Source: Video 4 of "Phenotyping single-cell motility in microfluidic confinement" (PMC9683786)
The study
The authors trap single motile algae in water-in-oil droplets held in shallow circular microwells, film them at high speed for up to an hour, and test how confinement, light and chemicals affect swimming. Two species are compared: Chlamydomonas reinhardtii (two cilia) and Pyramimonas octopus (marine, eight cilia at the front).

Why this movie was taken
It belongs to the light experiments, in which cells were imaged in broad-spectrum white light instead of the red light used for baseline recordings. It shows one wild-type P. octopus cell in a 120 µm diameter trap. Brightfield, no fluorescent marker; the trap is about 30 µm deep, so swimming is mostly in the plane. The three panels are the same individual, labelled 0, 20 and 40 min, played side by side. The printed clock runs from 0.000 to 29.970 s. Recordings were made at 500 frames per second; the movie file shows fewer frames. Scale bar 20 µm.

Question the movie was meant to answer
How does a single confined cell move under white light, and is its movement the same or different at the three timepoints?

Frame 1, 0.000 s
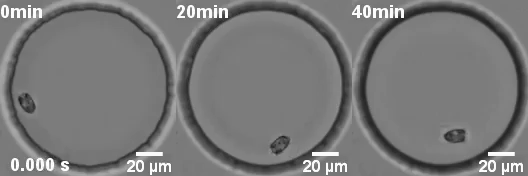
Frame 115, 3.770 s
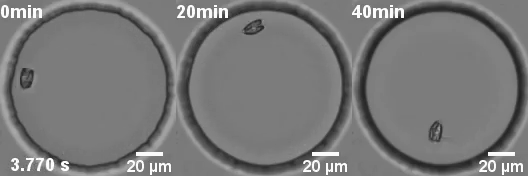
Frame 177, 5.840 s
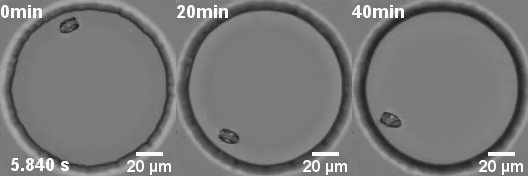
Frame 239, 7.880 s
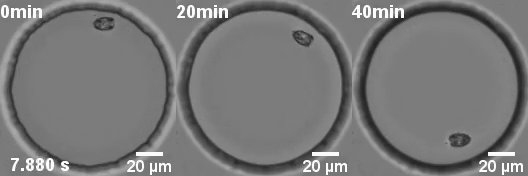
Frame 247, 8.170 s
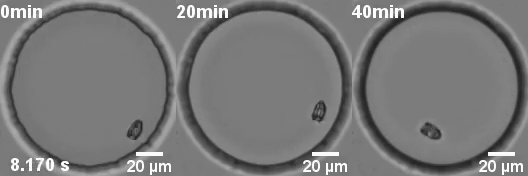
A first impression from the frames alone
Running speed drops in steps between records, separately from the run/rest switch. The frames show runs near 300 µm/s at 0 min and near 200 µm/s at 20 min. Each pace is held over many laps, so the difference is not a momentary fluctuation. At 40 min the run starts near 175 µm/s and fades. A simple run/shock/stop description would change how often the cell runs, not how fast a steady run is. Inference: the gait itself may have several power levels, for example a different beat frequency, stroke amplitude or number of active cilia. Swimming depth, salinity or fatigue could also explain the drop, and light is not shown to be the cause.

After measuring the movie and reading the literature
A trapped alga circles slower, then fades out
In one alga filmed under white light, wall-circling speed was about 303 µm/s at the start and about 206 µm/s twenty minutes later, and its two late runs faded to rest over seconds; why is untested.

What could not be tested comes first. The file cannot resolve cilia or beat frequency, and no movie shows a red-light cell of this species at matched times. So neither the mechanism nor light as the cause is tested, and everything here concerns one cell.

In that cell the speed difference is real. At 0 min it circles the wall for the whole clip at 303 ± 30 µm/s. At 20 min it holds 206 ± 23 µm/s for about 20 s, and only 2.7% of those windows exceed the slowest 5% mark of the first record. It then fades to rest over about 3 s. At 40 min it makes one run that starts near 176 µm/s and slows throughout.

Position does not easily explain it. At matched focus and distance from the centre, speeds are 316 against 204, 301 against 205 and 302 against 215 µm/s. True depth was not measured, and the focal plane may differ between records. The droplet rim stays at the same radius. Body roll is about 2.7 Hz at 0 min and seems to be near 2 Hz at 20 min, which would fit weaker drive, but the later peak passes a shuffled null in only 2 of 5 windows.

The reader's wording is too strong. Three snapshots cannot show steps, and the slow record itself ends in a stop, so the drop is not separate from resting. Other cells limit the claim. In Fig. 4B, one of five cells in this trap size dims much like this one, and another brightens with time. Fig. 6 supplement 1B shows no general fall in run speed, over a shorter white-light exposure.

The fades are less unusual than they look. An earlier paper on this species reports runs slowing to a stop as subsets of flagella switch off, with a time constant of 0.64 s; the two here fit at 1.4 and 2.1 s. Four red-light bouts in Video 2 end abruptly, but published red-light traces also sag before stops.

The source paper plots the decline per cell, describes it as more stopping and fewer runs, and suspects photodamage or metabolite build-up. Gradual loss of propulsion is the best reading, at about 55%; spontaneous variation is the main rival. What remains new is small: a lower cruising level held by one cell before it stopped. The original 500 fps recordings of all five cells would decide it.

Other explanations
1. Spontaneous variation in run speed (about 22%). For: n = 1; Fig. 4B row 1 rises; large differences between cells in Fig. 6 supplement 1B. Against: the two plateaus barely overlap and each lasts about 20 s or more.
2. Depth or wall distance (about 12%). For: focus steady at 0 min but swinging at 20 min, orbit radius 46.7 vs 43.8 µm, rim looks different, so the focal plane may have changed. Against: at 20 min plateau speed is 201, 213 and 204 µm/s in strongly defocused, partly defocused and in-focus windows, and the gap remains at matched radius. True depth was not measured.
3. Droplet shrinkage, salinity or viscosity (about 10%). Against: rim minimum at 58.5 µm in all three panels; authors report stable droplet volume for more than 1 h. Salinity untested.
4. Playback or clock artefact (about 1%). Against: all panels share one clock and lap counts do not depend on its jitter.

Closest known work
Nearest: PMC7616082 (opened), same species: runs decelerate to a full stop by sequentially deactivating subsets of flagella, tanh time 640 ms. Same: graded run-to-stop fade. Different: no comparison of one cell over tens of minutes; the two fades here fit at 1.4 and 2.1 s.
PMC7017343 (opened): partial activation of flagella in several multiflagellates, slow axial rotation of P. octopus. No sustained slow run found in the passages read.
PMC9683786 (source, opened): plots the drop per cell without discussing run speed.
Left as new: a lower cruising plateau held for about 20 s in one cell, and two slow fades.
Search results only, not opened: PMC10972011, PMC11098555.

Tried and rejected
Frame-to-frame speed was dropped because of the uneven clock. Beat frequency is out of reach at about 15 kept frames per second. First roll spectra were dominated by lap-locked shading; the rerun failed once on a syntax error and then removed that shading. Peaks near 5.0 Hz are ascribed to the sampling pattern, so the 20 min roll rate is only suggestive. Body size was not compared because the moments depend on focus. C. reinhardtii values above 600 µm/s look like tracker jumps, so medians are used. tanh fits to Video 2 bouts fall below the time resolution, so only 'abrupt' is claimed. My earlier 20 min figure (199) included the final fade; the plateau alone is 206.

